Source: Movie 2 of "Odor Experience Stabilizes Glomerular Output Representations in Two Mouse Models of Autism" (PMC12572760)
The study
The authors train water-deprived, head-fixed mice (Shank3B+/-, Cntnap2-/- and wild type) to lick or not lick for weak target odours mixed with strong background odours, and image the olfactory bulb through thinned bone.

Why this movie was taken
It is the Shank3B+/- example in a set of three, one per genotype. Thy1-GCaMP6f labels mitral and tufted cells (calcium sensor, brighter when calcium rises). Wide-field fluorescence was taken at 20 Hz, shown as change from the air period before odour, spatially filtered to remove broad signal and fine noise. Average of 10 repeats; images averaged over 750 ms windows. Single panel in false colour; no colour scale, scale bar or clock is visible in the frames supplied. Text labels name the odours: Background 1 and 2 (ethyl butyrate and limonene, 0.1% of saturated vapour pressure) and Target odor (no-go ethyl propionate, 0.025%). In the task, odours start 750 ms apart and then overlap. Whether the mouse was naive or trained, and the playback speed, are not stated.

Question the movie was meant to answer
Does the filtered signal in a Shank3B+/- bulb change during odour delivery, and if so where and when?

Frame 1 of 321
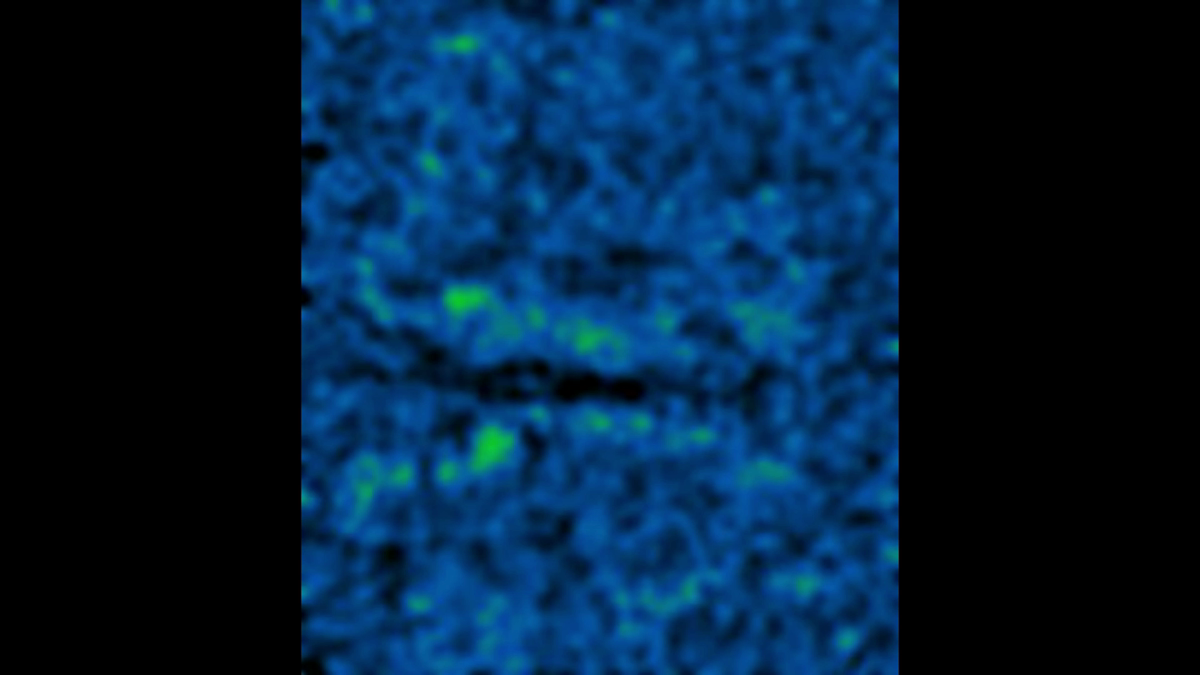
Mitral and tufted cells in the mouse olfactory bulb are close to rest here, carrying only a weak, patchy calcium signal before any odour label appears. In the mammalian bulb, sensory neurons expressing the same receptor converge on a glomerulus, where they excite the apical tufts of these output cells. Periglomerular and granule cells inhibit them, so each odour normally evokes its own glomerular pattern, paced by breathing and reshaped by inhibition and adaptation. GCaMP6f reports their calcium, and the filtering favours compact glomerulus-sized spots, probably mostly tuft signal, over diffuse activity.

A few small foci stand slightly above baseline, mostly in two rows flanking a dark band. That band is probably the midline between the two bulbs with its overlying venous sinus, and the rough mirror arrangement fits the paired glomerular maps; a large surface vessel is the alternative. Because the display shows change from the air period, these foci may be spontaneous or breathing-linked activity that ten repeats did not average out, or residual blood-flow or movement signal.

The experiment will test whether strong backgrounds recruit particular glomeruli in this Shank3B+/- bulb, whether those responses last, and whether a fourfold weaker target adds anything detectable on top.

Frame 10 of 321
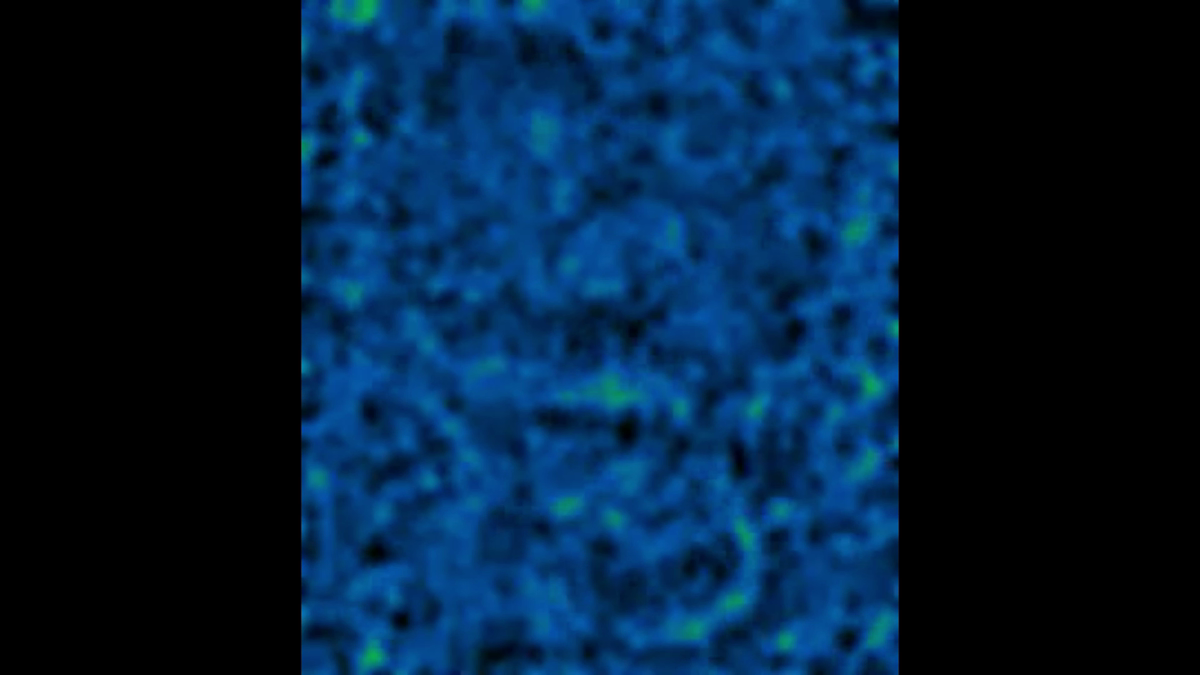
The mitral and tufted cells are still at rest, and no glomerular response has formed while the odour labels remain absent. The GCaMP6f foci beside the midline weaken in steps: one is still present after its neighbours have faded, then it goes too. By now only scattered weak foci remain, in mostly different places. Neighbouring images share little of their noise, so each is probably one 50 ms sample of the 20 Hz recording rather than a 750 ms mean, and the whole fade takes only 0.1 to 0.2 s. This turnover suits spontaneous or breathing-linked firing, movement or residual noise better than steady drive to particular glomeruli.

The dark band fades with the foci, and only a short, faint streak is present now. Because the signal is a change from the air period, a fixed vessel need not look dark. The band was a transient dip at the midline, probably from blood volume or movement, and some of the bright rows may be filter overshoot beside it. An odour response should therefore exceed this flicker and hold its position.

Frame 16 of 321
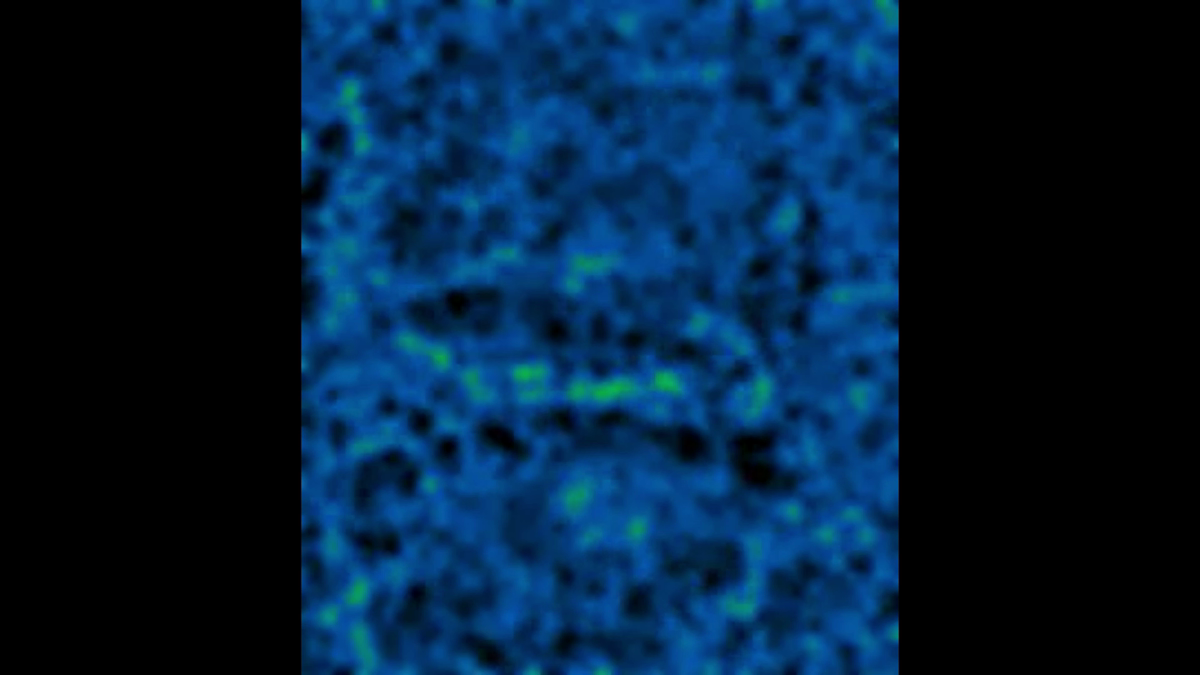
The mitral and tufted cells still show no identifiable odour response, and no odour is labelled, but a coherent signal now builds near the presumed midline. A weak streak there strengthens into a compact patch, is then strongest towards one end, and finally spreads into a broken chain of foci bordered by dark strips on both sides.

Neighbouring glomeruli could produce such beads if their tufts fired together, for instance with a change in breathing. A single line following the midline fits less well with odour maps, which are scattered and roughly paired across the two bulbs. More probably, slight brain movement or a change in blood volume around the midline sinus, where haemoglobin absorbs GCaMP6f light, alters the fluorescence, and the spatial filter deepens the dark borders.

This weakens my earlier test: holding position is not enough, because this pre-odour signal recurs in nearly the same place. A convincing response should also start with an odour and appear away from this line.

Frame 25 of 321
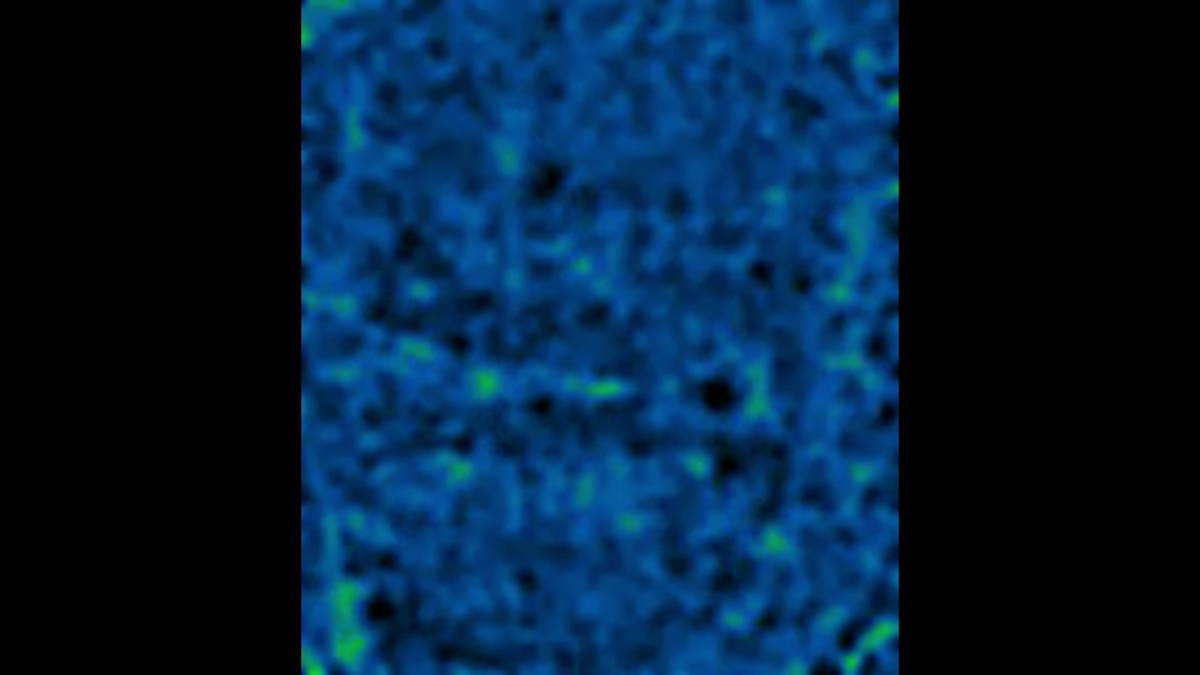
The mitral and tufted cells remain in their pre-odour state: no odour is labelled, and no set of glomeruli switches on and stays on. The midline signal fades, returns as an almost continuous streak, nearly disappears again, and is now reduced to two separate foci. The earlier "build-up" therefore looks like one swing of a repeating fluctuation. Loss and return along one line within about 0.2 s favour small movements of the brain or pulsing of the sinus over a slow blood-volume change, although breathing-linked firing could also recur.

The dark area beside one end of the line outlasts several of these swings before shrinking, so it may have a partly separate, probably vascular, cause. A few weak foci to one side recur in roughly the same region and could be spontaneously active glomeruli. The new strong patches lie near the edges of the field, where movement or filtering is a likelier source than odour-driven calcium.

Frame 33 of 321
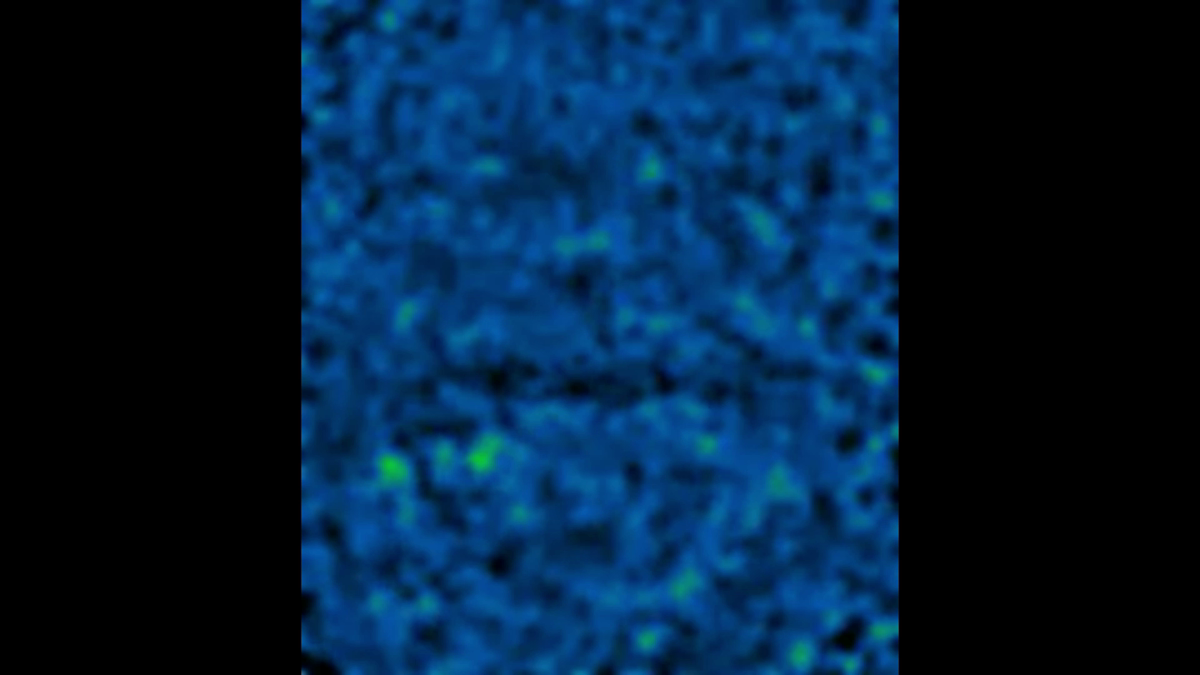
The mitral and tufted cells still show no identifiable odour response, and no odour is labelled, but a small cluster of foci on one side of the presumed midline brightens. One focus appears there, the cluster dims, and then two foci strengthen together in almost the same places. They are compact enough for neighbouring glomeruli that are spontaneously active or breathing-linked. However, they sit where the bright row on this side stood at the start of the movie, and they return together with the dark midline band. The same midline change, through blood volume, movement or filter overshoot, could therefore brighten them, and most of the opposite row is missing.

The midline itself reverses sign: its streak is lost and a dark band returns. Near one end, a compact dark spot gives way to a brief, intense bright one in almost the same place, lasting a single 50 ms sample. Swings both above and below baseline at fixed sites favour brain movement or blood pulsation against vessels over firing. Brightness alone therefore cannot identify an odour response, and this cluster is a poor test of one unless it departs from the midline swing.

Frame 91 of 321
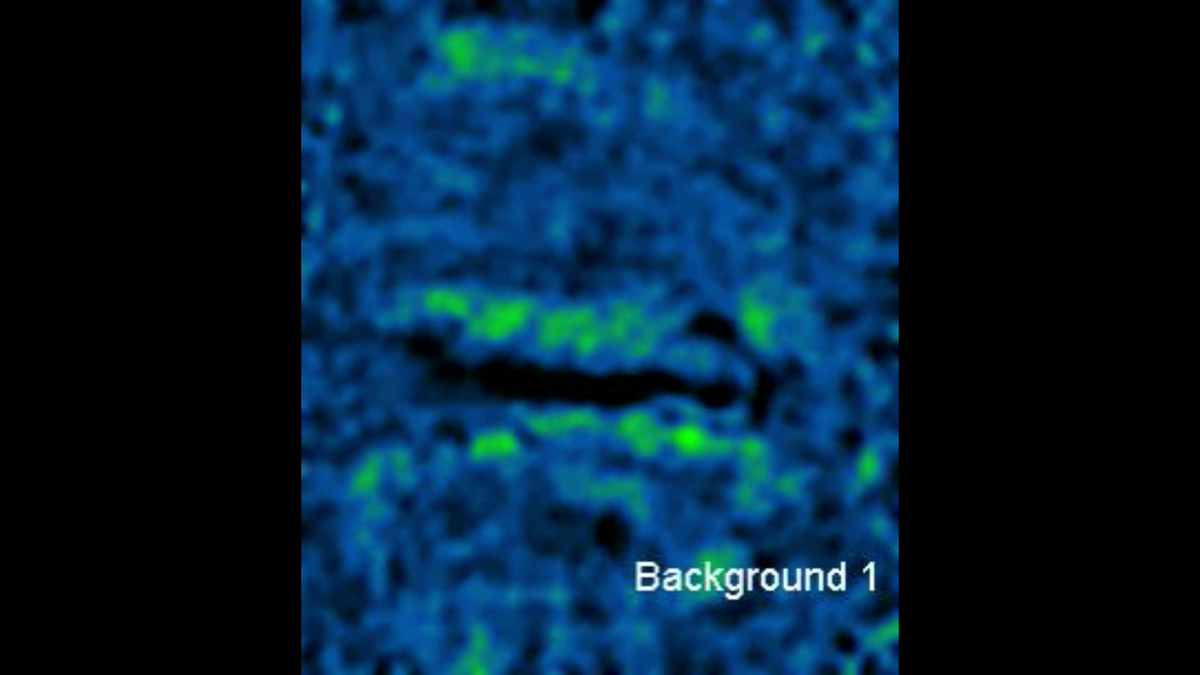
The mitral and tufted cells have probably not yet begun to respond to Background 1, although the GCaMP6f signal now rises in rows on both sides of the midline. The label arrived only about 0.15 s ago. In an earlier study of a similar task, odour needed about 0.1 s to travel from valve to nose (PMC9925783), which leaves little time for inhalation and transduction. The rise also has a precedent in clean air: the midline has been swinging between bright and dark about every 0.7 s, and in its dark phases the bordering rows brightened in a similar pattern. The present swing is deeper and includes a patch far from the midline, so a first trace of odour input is possible.

This rhythm may be breathing, because sniffing raises fluorescence across the bulb of awake mice even in clean air (PMC3610170), although mice in the similar task took about 2.2 sniffs per second before odour (PMC9925783). Brain movement or blood volume, exaggerated by the filter, is the alternative. One focus in one bulb does not follow the midline: it strengthened over roughly 0.3 s before the label and is still raised. Its early start means that odour did not cause it. Persistence through the odour will be the stronger test.

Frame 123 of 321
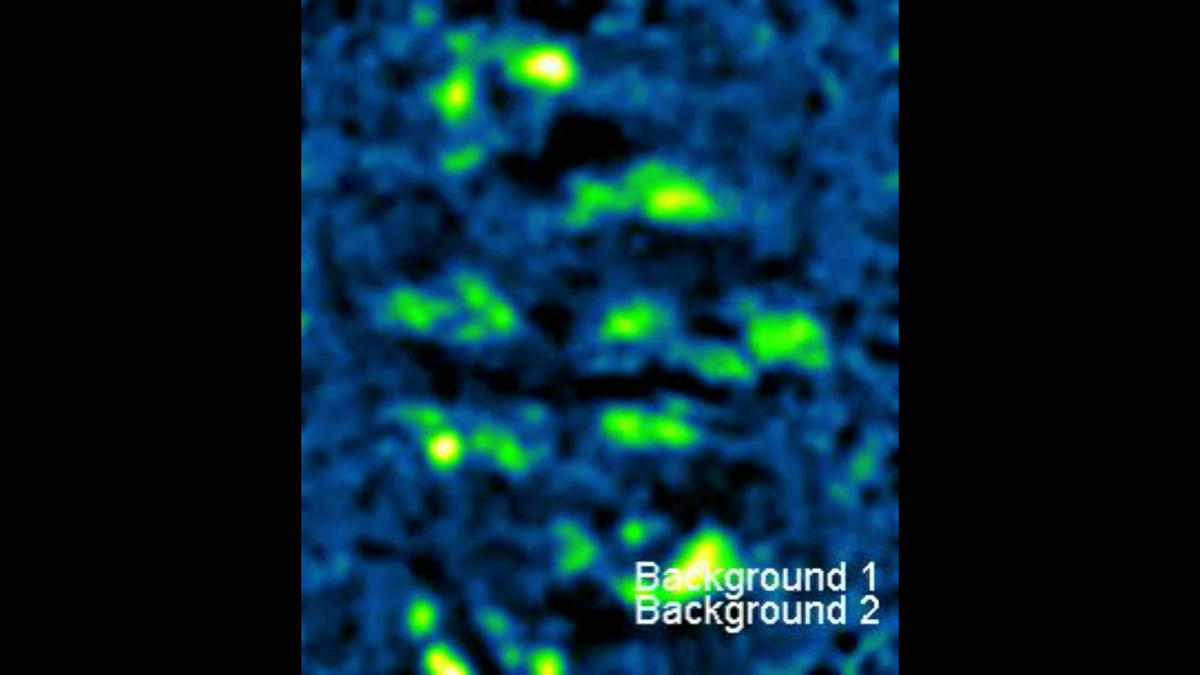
The mitral and tufted cells now give a convincing odour response: many compact GCaMP6f foci rise in both bulbs, including far from the midline. The activity seen just after the Background 1 label and the dark midline first vanished together, leaving a nearly flat field.

A focus far from the midline then rises about 0.6 s after the Background 1 label and, by the time Background 2 is labelled at 0.75 s, is already one of the strongest. Other foci join and strengthen in place within about 0.15 s, with a rough counterpart set in the opposite bulb, as expected if receptor-specific sensory axons excite paired glomeruli. Background 1 probably drives most of this response, after odour travel, inhalation and transduction. Background 2 has been labelled for only about 0.15 s, much less than the delay that Background 1 needed. The rows beside the midline are less certain than the distant foci, because the dark band has returned with them.

The focus that brightened before the odour dims as the response builds, and dark areas deepen beside active foci. Lateral inhibition could contribute, but filter undershoot is at least as likely.

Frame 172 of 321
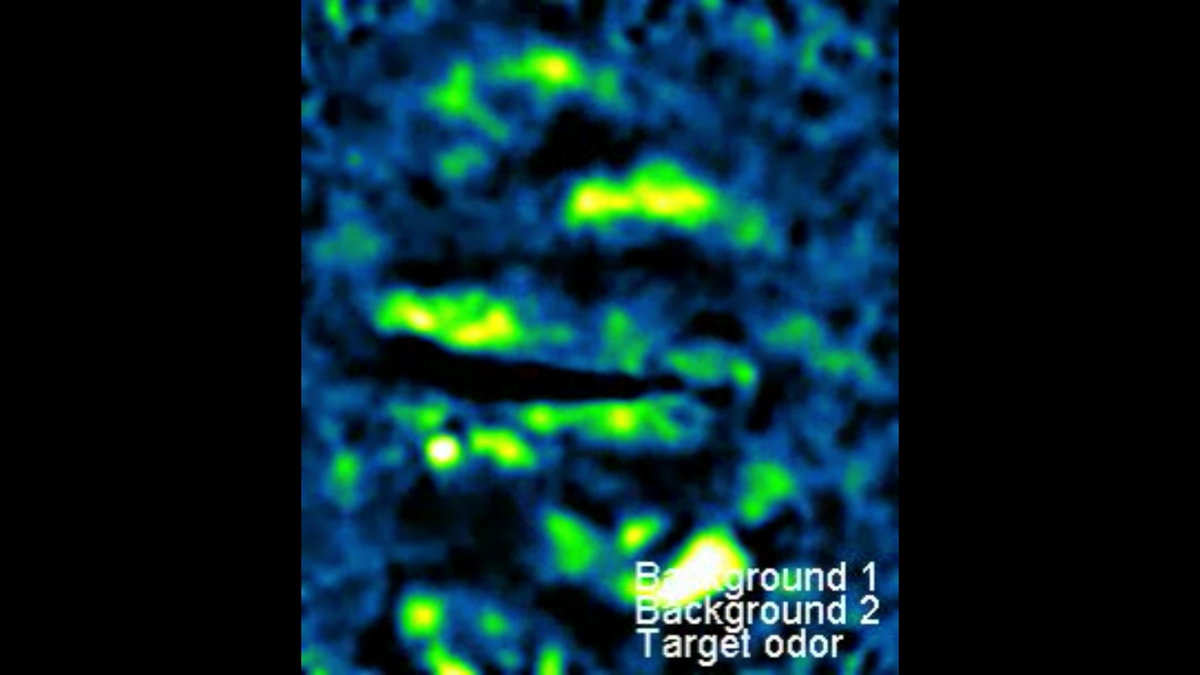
The mitral and tufted cells sustain part of their odour response and then brighten after the target joins the backgrounds. Mirror-placed foci well away from the midline persist through a lull in which the most distant focus loses about two thirds of its rise, and members of these groups in both bulbs even strengthen. They are the best evidence for continuing odour drive to paired glomeruli. The lull elsewhere could reflect adaptation, inhibition or a breathing-linked fluctuation.

After the target label appears, the signal stays low for about 0.25 s, then rises abruptly over about 0.1 s, mainly at established sites. Ethyl propionate resembles ethyl butyrate and could recruit overlapping receptors. However, this delay is less than half that after Background 1, for an odour four times weaker, so late Background 2 input, a sniff or another shared state change may be likelier. The pattern is reweighted: the paired foci are now stronger than before the target, whereas the most distant focus flares to about its earlier peak and then weakens. A uniform gain change would not explain that.

Some of the burst is probably not neural. As it starts, a spot at one end of the midline flashes for about 0.1 s, the midline band darkens, and texture grows near the field edges, as brain movement or blood pulsation could produce. The rows beside the midline fade and return with that band, so they count least.

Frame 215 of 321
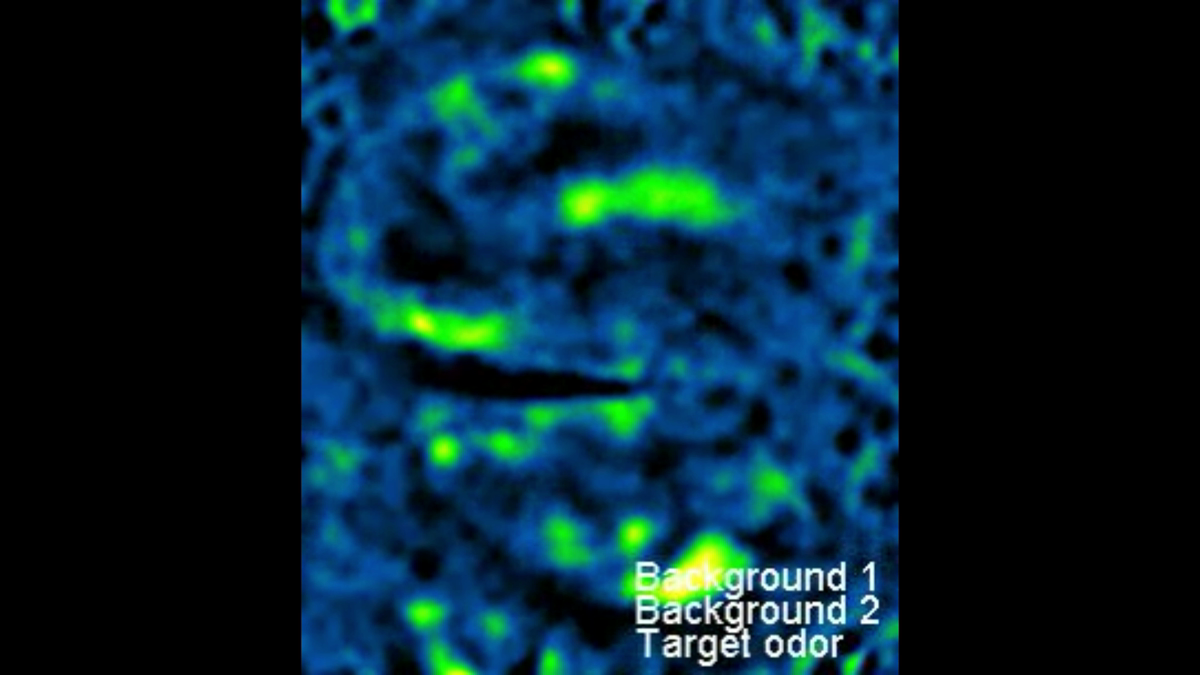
The mitral and tufted cells are holding a sustained glomerular response while all three odours remain labelled, but at a lower level than the burst after the target. The mirror-placed foci away from the midline, one group in each bulb, stay raised throughout, although the strongest one loses its intense peak. This fits continuing receptor-neuron input, with the decline probably reflecting sensory-neuron adaptation, local inhibition or the end of the burst's shared component. No lasting new focus appears that could be assigned to ethyl propionate.

Other sites behave differently. Most of the rows beside the midline nearly vanish as the dark band fades, then return with it, and foci near the far margin of one bulb swing roughly in step. This peak comes about 0.7 s after the burst, with no new odour label, which matches the midline rhythm in clean air. Breathing-linked firing could therefore drive part of it, since sniffing modulates these cells in awake mice (PMC3610170). Blood volume or movement probably accounts for much of the midline swing, and a rim along the bulb's edge and strong texture near the field edges suggest continuing movement.

The burst that followed the target label may partly have been one such swing.

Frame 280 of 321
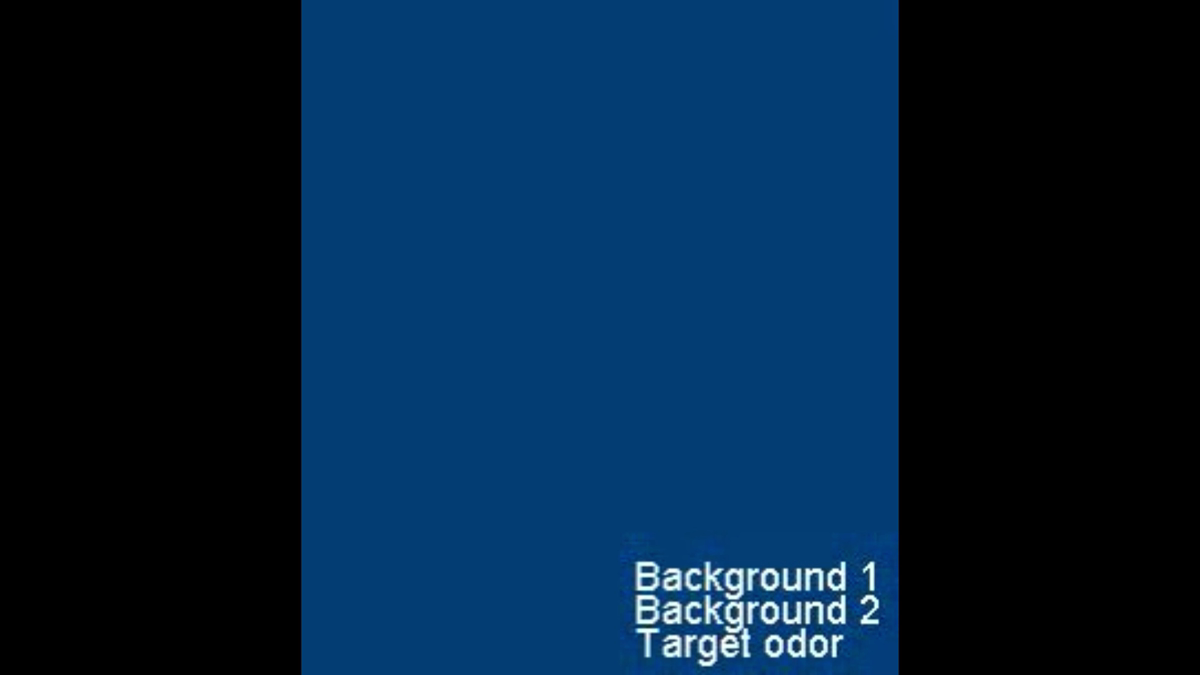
The mitral and tufted cells carry a weaker but persistent glomerular response for as long as this interval can be read, to about 3 s after the target label. GCaMP6f signal in the mirror-placed foci of both bulbs first drops by roughly 15 to 30% in one step, then declines slowly with small fluctuations. At the same step, within about 0.1 s, the dark midline band and the texture near the field edges also largely disappear, and the most distant focus loses about half its signal. So widespread and sudden a loss is probably in large part the end of movement or a blood-related change rather than adaptation of receptor neurons.

The foci that remain afterwards are the most trustworthy part of the response, because band-linked movement, blood-volume or filter effects cannot readily explain them. Continuing receptor-neuron input partly offset by adaptation or inhibition fits. A reduced patch beside one end of the midline also outlasts the band, so it probably includes some glomerular activity.

The current field is completely uniform, lacking even residual noise, although all three labels remain. This is probably filler after the last recorded sample, not sudden silence of the output cells. An earlier study of a similar task presented its target for 3 s (PMC9925783), so the record may stop near the end of the odour, but odour offset itself is not shown.

